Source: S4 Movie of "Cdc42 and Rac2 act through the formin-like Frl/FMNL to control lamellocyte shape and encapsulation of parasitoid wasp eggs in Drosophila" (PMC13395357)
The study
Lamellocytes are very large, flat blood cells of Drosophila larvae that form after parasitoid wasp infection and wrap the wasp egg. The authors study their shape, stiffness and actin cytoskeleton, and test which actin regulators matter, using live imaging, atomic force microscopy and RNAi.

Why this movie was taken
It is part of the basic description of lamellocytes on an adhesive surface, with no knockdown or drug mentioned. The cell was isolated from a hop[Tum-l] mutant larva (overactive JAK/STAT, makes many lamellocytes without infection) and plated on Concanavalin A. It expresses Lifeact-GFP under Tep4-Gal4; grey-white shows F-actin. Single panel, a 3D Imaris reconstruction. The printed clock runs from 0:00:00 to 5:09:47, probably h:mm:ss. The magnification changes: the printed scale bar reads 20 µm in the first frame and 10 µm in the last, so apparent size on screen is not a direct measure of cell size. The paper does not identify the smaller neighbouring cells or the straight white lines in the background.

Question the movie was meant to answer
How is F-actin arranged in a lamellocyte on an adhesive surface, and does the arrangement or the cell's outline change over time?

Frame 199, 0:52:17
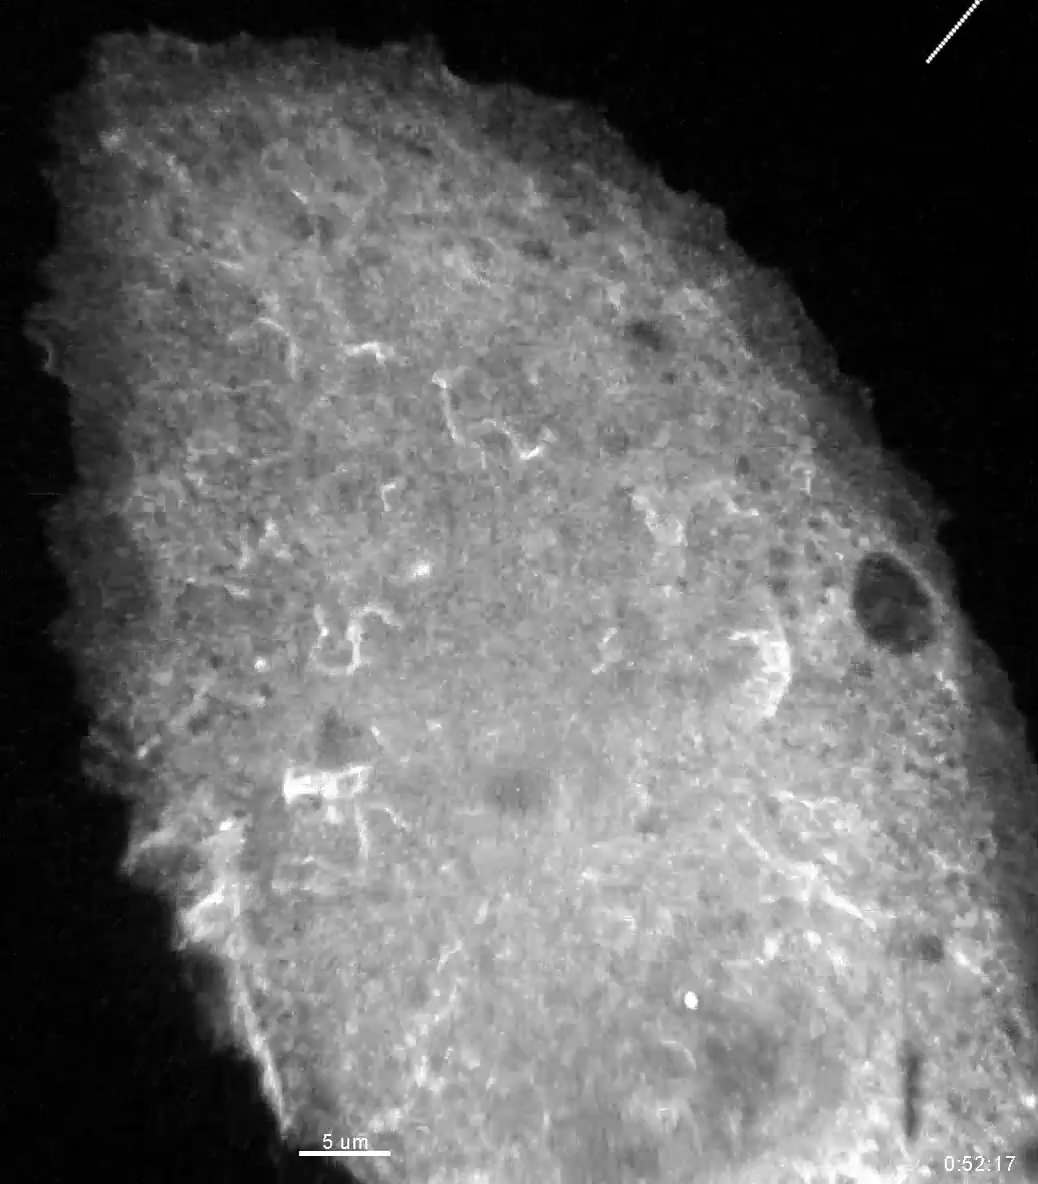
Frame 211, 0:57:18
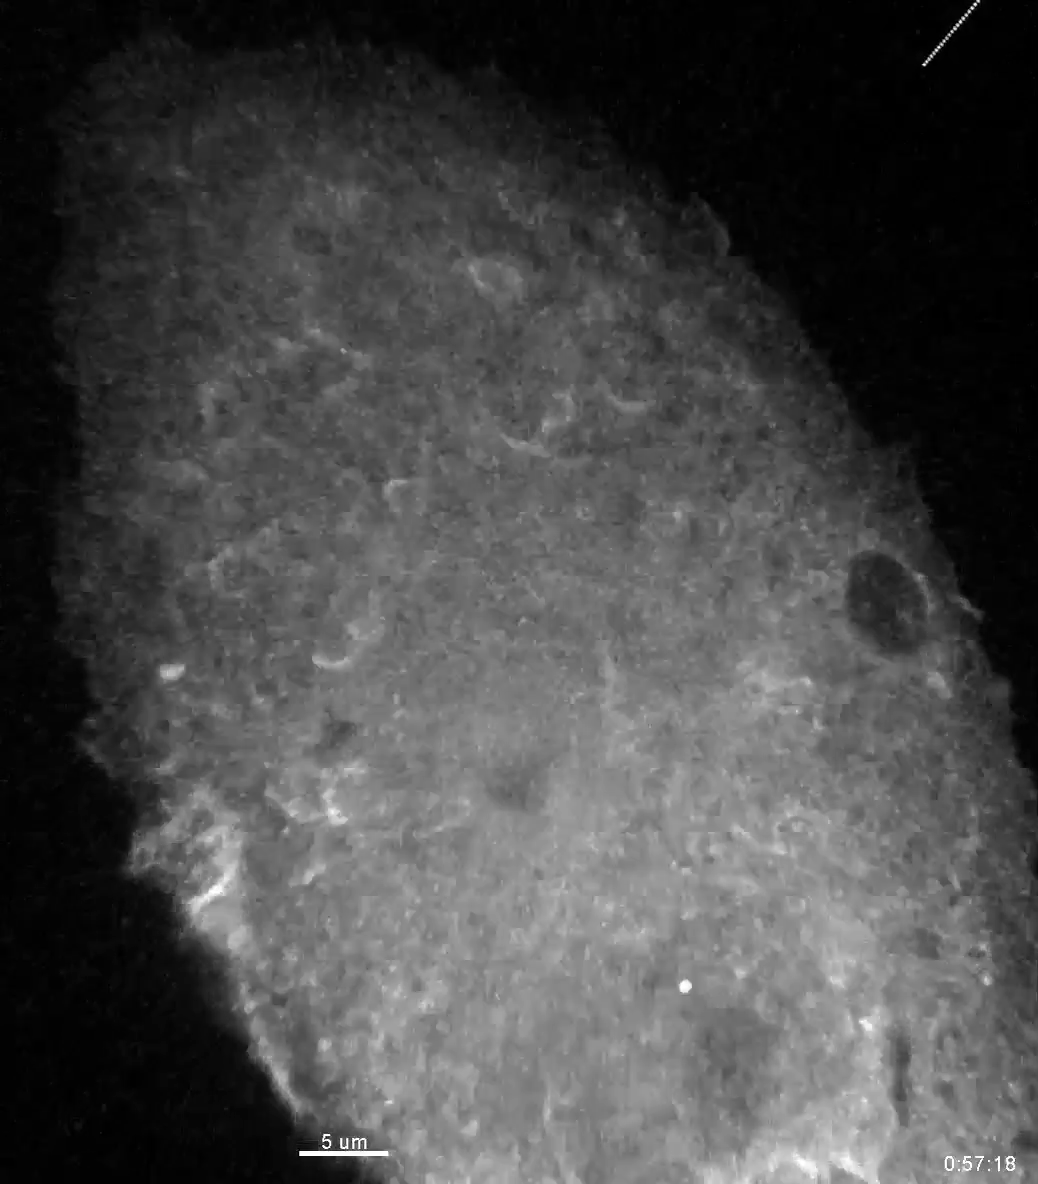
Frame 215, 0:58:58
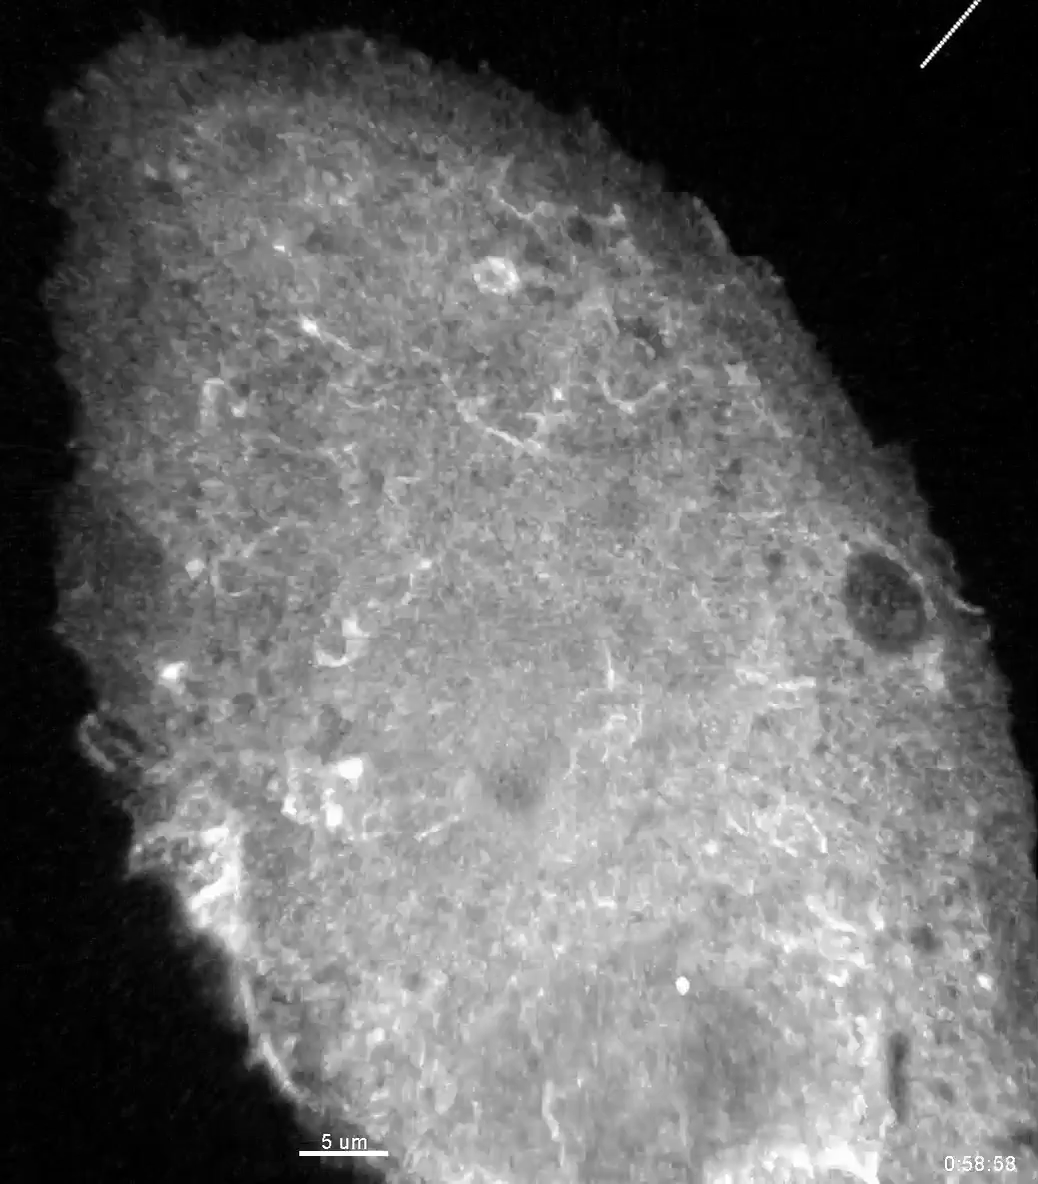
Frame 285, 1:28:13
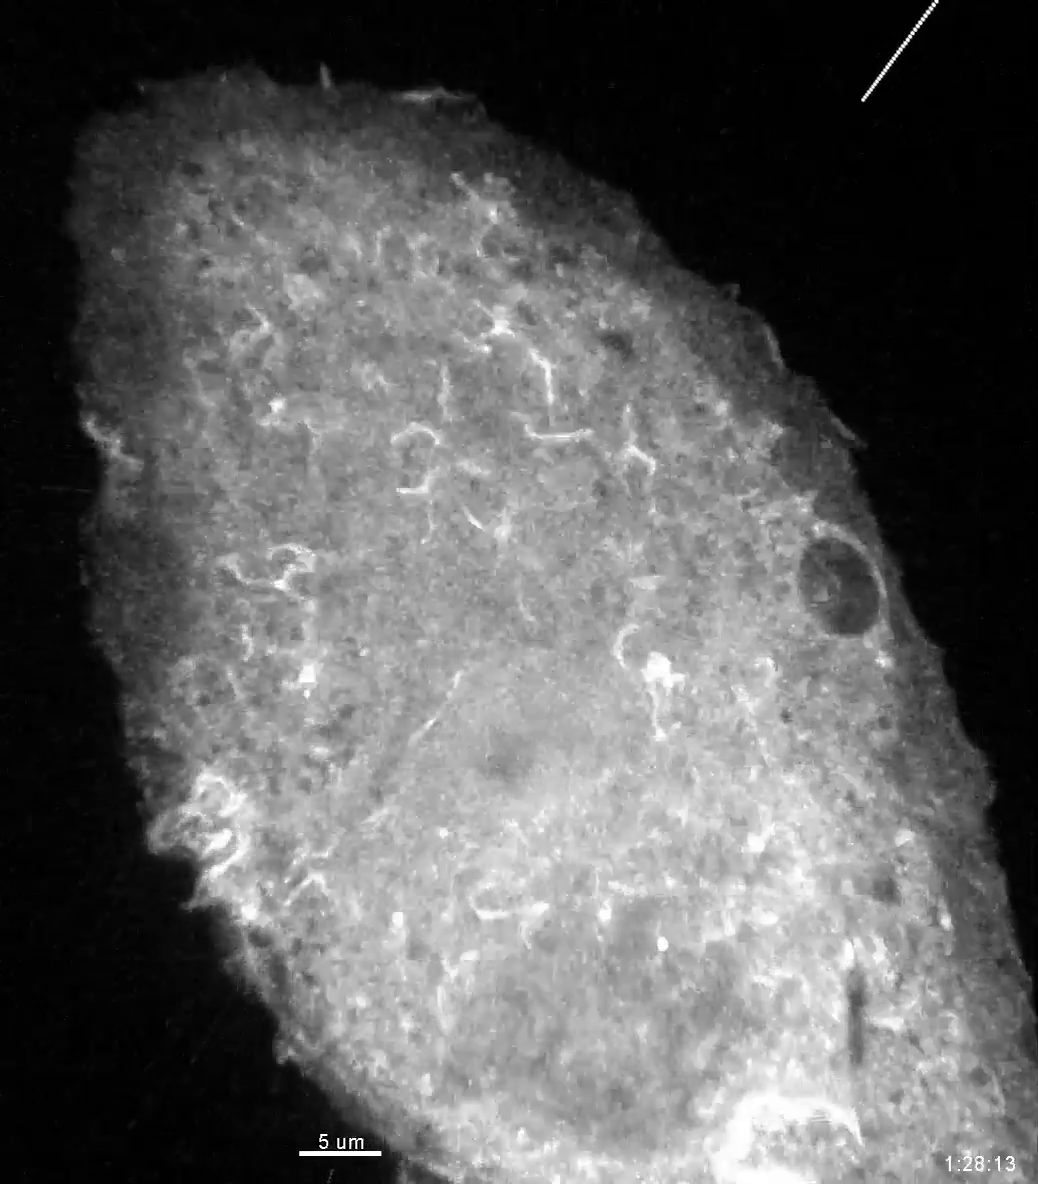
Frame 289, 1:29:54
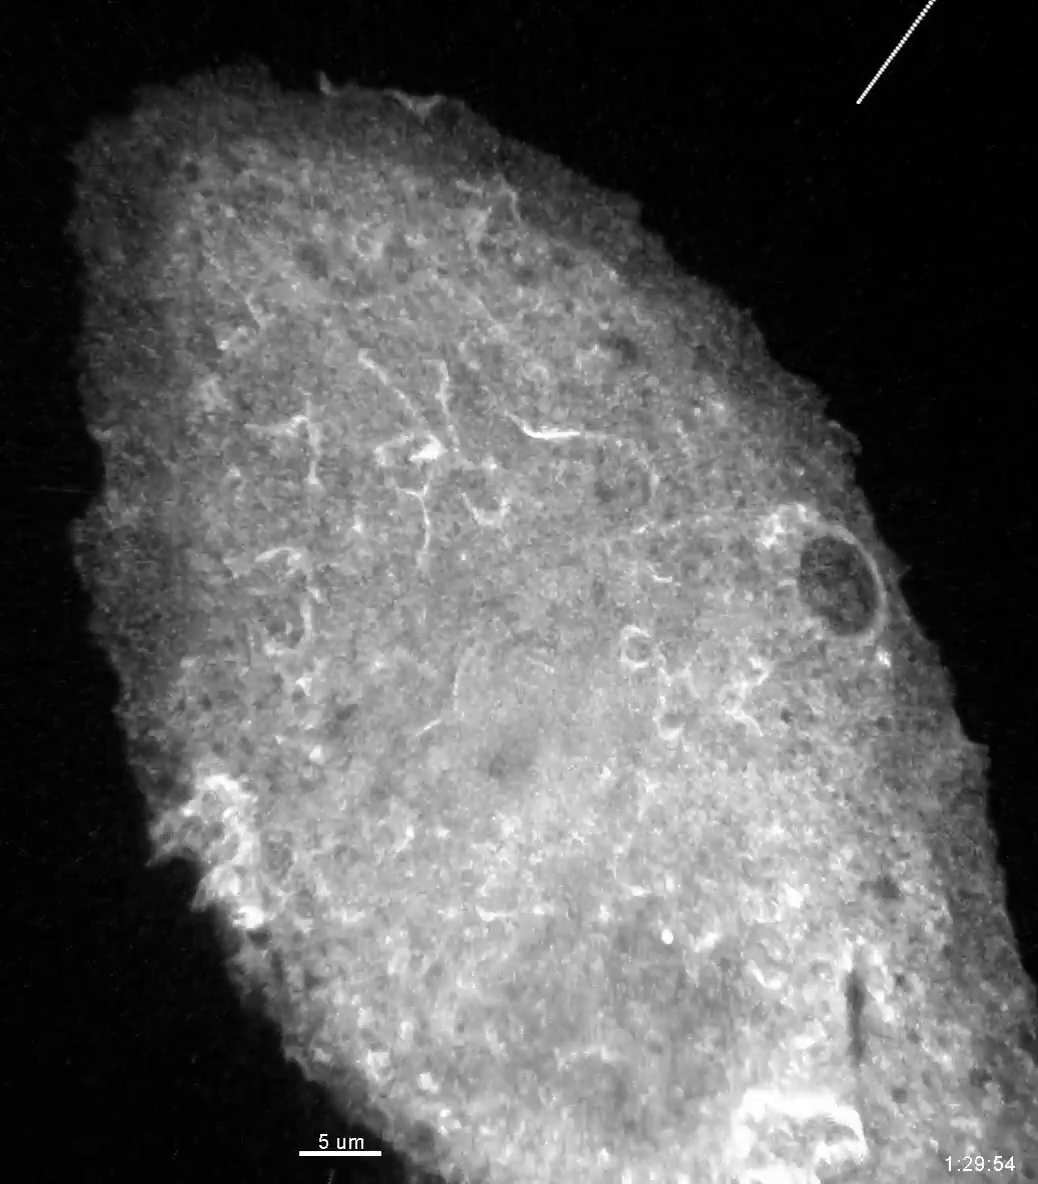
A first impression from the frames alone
A flank ruffle with a fixed address assembles F-actin for about five hours and matures from one fringe into paired clusters. Seen: folds at this site form and collapse within minutes, but the site stays active and lies about 41 µm from the slit at both 0:57 and 5:09. It begins as one jagged fringe, shows two fold groups from about 2:38 (roughly 9-11 µm apart), and ends as two adjoining actin-rich clusters about 7 µm across. One side stays dense from about 4:19 while the other keeps turning over. Established: ruffles are usually driven by Rac and branched actin. Inference: a local adhesion, membrane or signalling feature, or the edge curvature itself, keeps re-triggering assembly without local margin advance. A lamellocyte waiting to wrap a target might keep such a membrane store. The background describes no persistent site of this kind.

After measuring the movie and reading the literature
Actin folds keep rebuilding at one edge site
On one large fly blood cell, short-lived actin-rich folds were seen at the same stretch of edge throughout five hours, but relative to the brightening cell they did not measurably build up, and the cause of the fixed place was not tested.

A lamellocyte is a very large, flat fly immune cell. Here one lies on a sticky surface for five hours with its actin labelled. The first reader saw one stretch of its edge ruffle at a fixed place and mature into two clusters.

What could not be tested comes first. There is no marker for adhesion, membrane or Rac and no transmitted light, and the cell barely moves. So the cause, whether the site is anchored to dish or cell, and a hidden particle all remain open.

The fixed place is real in this one cell. Registered on a dark vacuole, the edge signal peaks at this flank in 4 of 4 windows from 10 to 99 min, about 19 µm along the cell. Its distance from a dark slit is about 41, 39 and 42 µm at 0:00, 0:58 and 5:09, against a landmark control of 26 and 27 µm. The folds do not last: texture similarity falls to 0.36 by 6.7 min and 0.10 by 13 min, while the vacuole stays recognisable. Folds elsewhere turn over faster still, so the fixed place, not the turnover, is what stands out.

Several measurements go against the original description. The fringe is there from the first frame. The site keeps a steady 1.20-1.22 ratio to a reference region while the cell brightens, so five-hour assembly is not shown, though saturation could hide some. The paper reports rising driver expression. The two bands move from about 10.5 to about 6 µm apart, if they are the same two. The edge just below the site is also fairly bright. A larger ring of folds sits near the cell's tip.

Among four other movies examined, one untreated match exists: a single S3 ring that stays within about 3 µm from 1:36 to 8:00 as its cell edge withdraws. Its turnover was not measured and it was not at the edge at first. S7 and S8 show persisting clusters or a ring under drug or knockdown; S1 shows none obvious.

The paper names circular ruffles and actin-ringed vesicles in S3 and S4 and arrows the S3 ring over 1-7 h in Fig 1E. Fibroblast ruffles are known to re-fire at one position and stall near edges for minutes. The likeliest reading is the same kind of behaviour lasting for hours in one lamellocyte. Anchoring by adhesion is an inference, and a membrane store for wrapping has no support here.

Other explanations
1. Substrate-anchored adhesive actin rosette (podosome-like), about 0.2. For: the S3 ring keeps its dish position; late S4 brightness reaches the base in edge-on view. Against: in S4 dish-fixed and cell-fixed cannot be separated; early forms look like free folds; saturated brightness spreads vertically.
2. Particle, debris or surface defect repeatedly probed (frustrated uptake), about 0.2. For: fixed place, rings round dark holes. Against: no particle seen, but no transmitted light, so not excluded. This is the first reader's own refuting condition and it stays open.
3. Display effects (rising expression, saturation, projection): explain much of the apparent five-hour intensification but not the place, seen early before heavy saturation.
4. Edge curvature or a membrane store for wrapping, about 0.05. Untested; the tip ring and S3 ring do not sit at such a corner.

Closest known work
PMC4289068 (opened, passages), the nearest result outside the source: fibroblast circular dorsal ruffles re-appear at the same position, typically every 5-6 min, and can stall near the edge for minutes as actin-dense structures. Same: fixed place, minutes-scale dynamics, edge location. Left as new: the cell type and the hours-long duration, in one S4 cell.
PMC13395357 (source, opened): ring-like ruffles in lamellocytes and an arrowed ring over 1-7 h. Left as new: measured place and turnover of the S4 flank.
PMC3237434 (abstract only): Rac and lamellipodia biased to corners of square fibroblasts through paxillin; differs in cell and structure.
PMC5481797 (abstract only): circular ruffles as actin fronts in a bistable system.
PMC3095607 (abstract only): Rac1 and integrin localisation in Drosophila immune cells.
PMC8042924 (abstract only): ruffling needs continuous Rac1 activation.

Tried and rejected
First vacuole tracker failed; template matching replaced it (scores 0.93-0.98). Apparent 50 px drift rejected as zoom. Net actin build-up not supported after normalising. Margin advance or retreat at the site: 38.6 then about 40.6 µm from the vacuole after zoom correction, within scale error. 'Unique site' rejected: tip ring. The S7 flank dome was not counted, being a large saturating bulge under colchicine. S3 ring turnover was not measured.

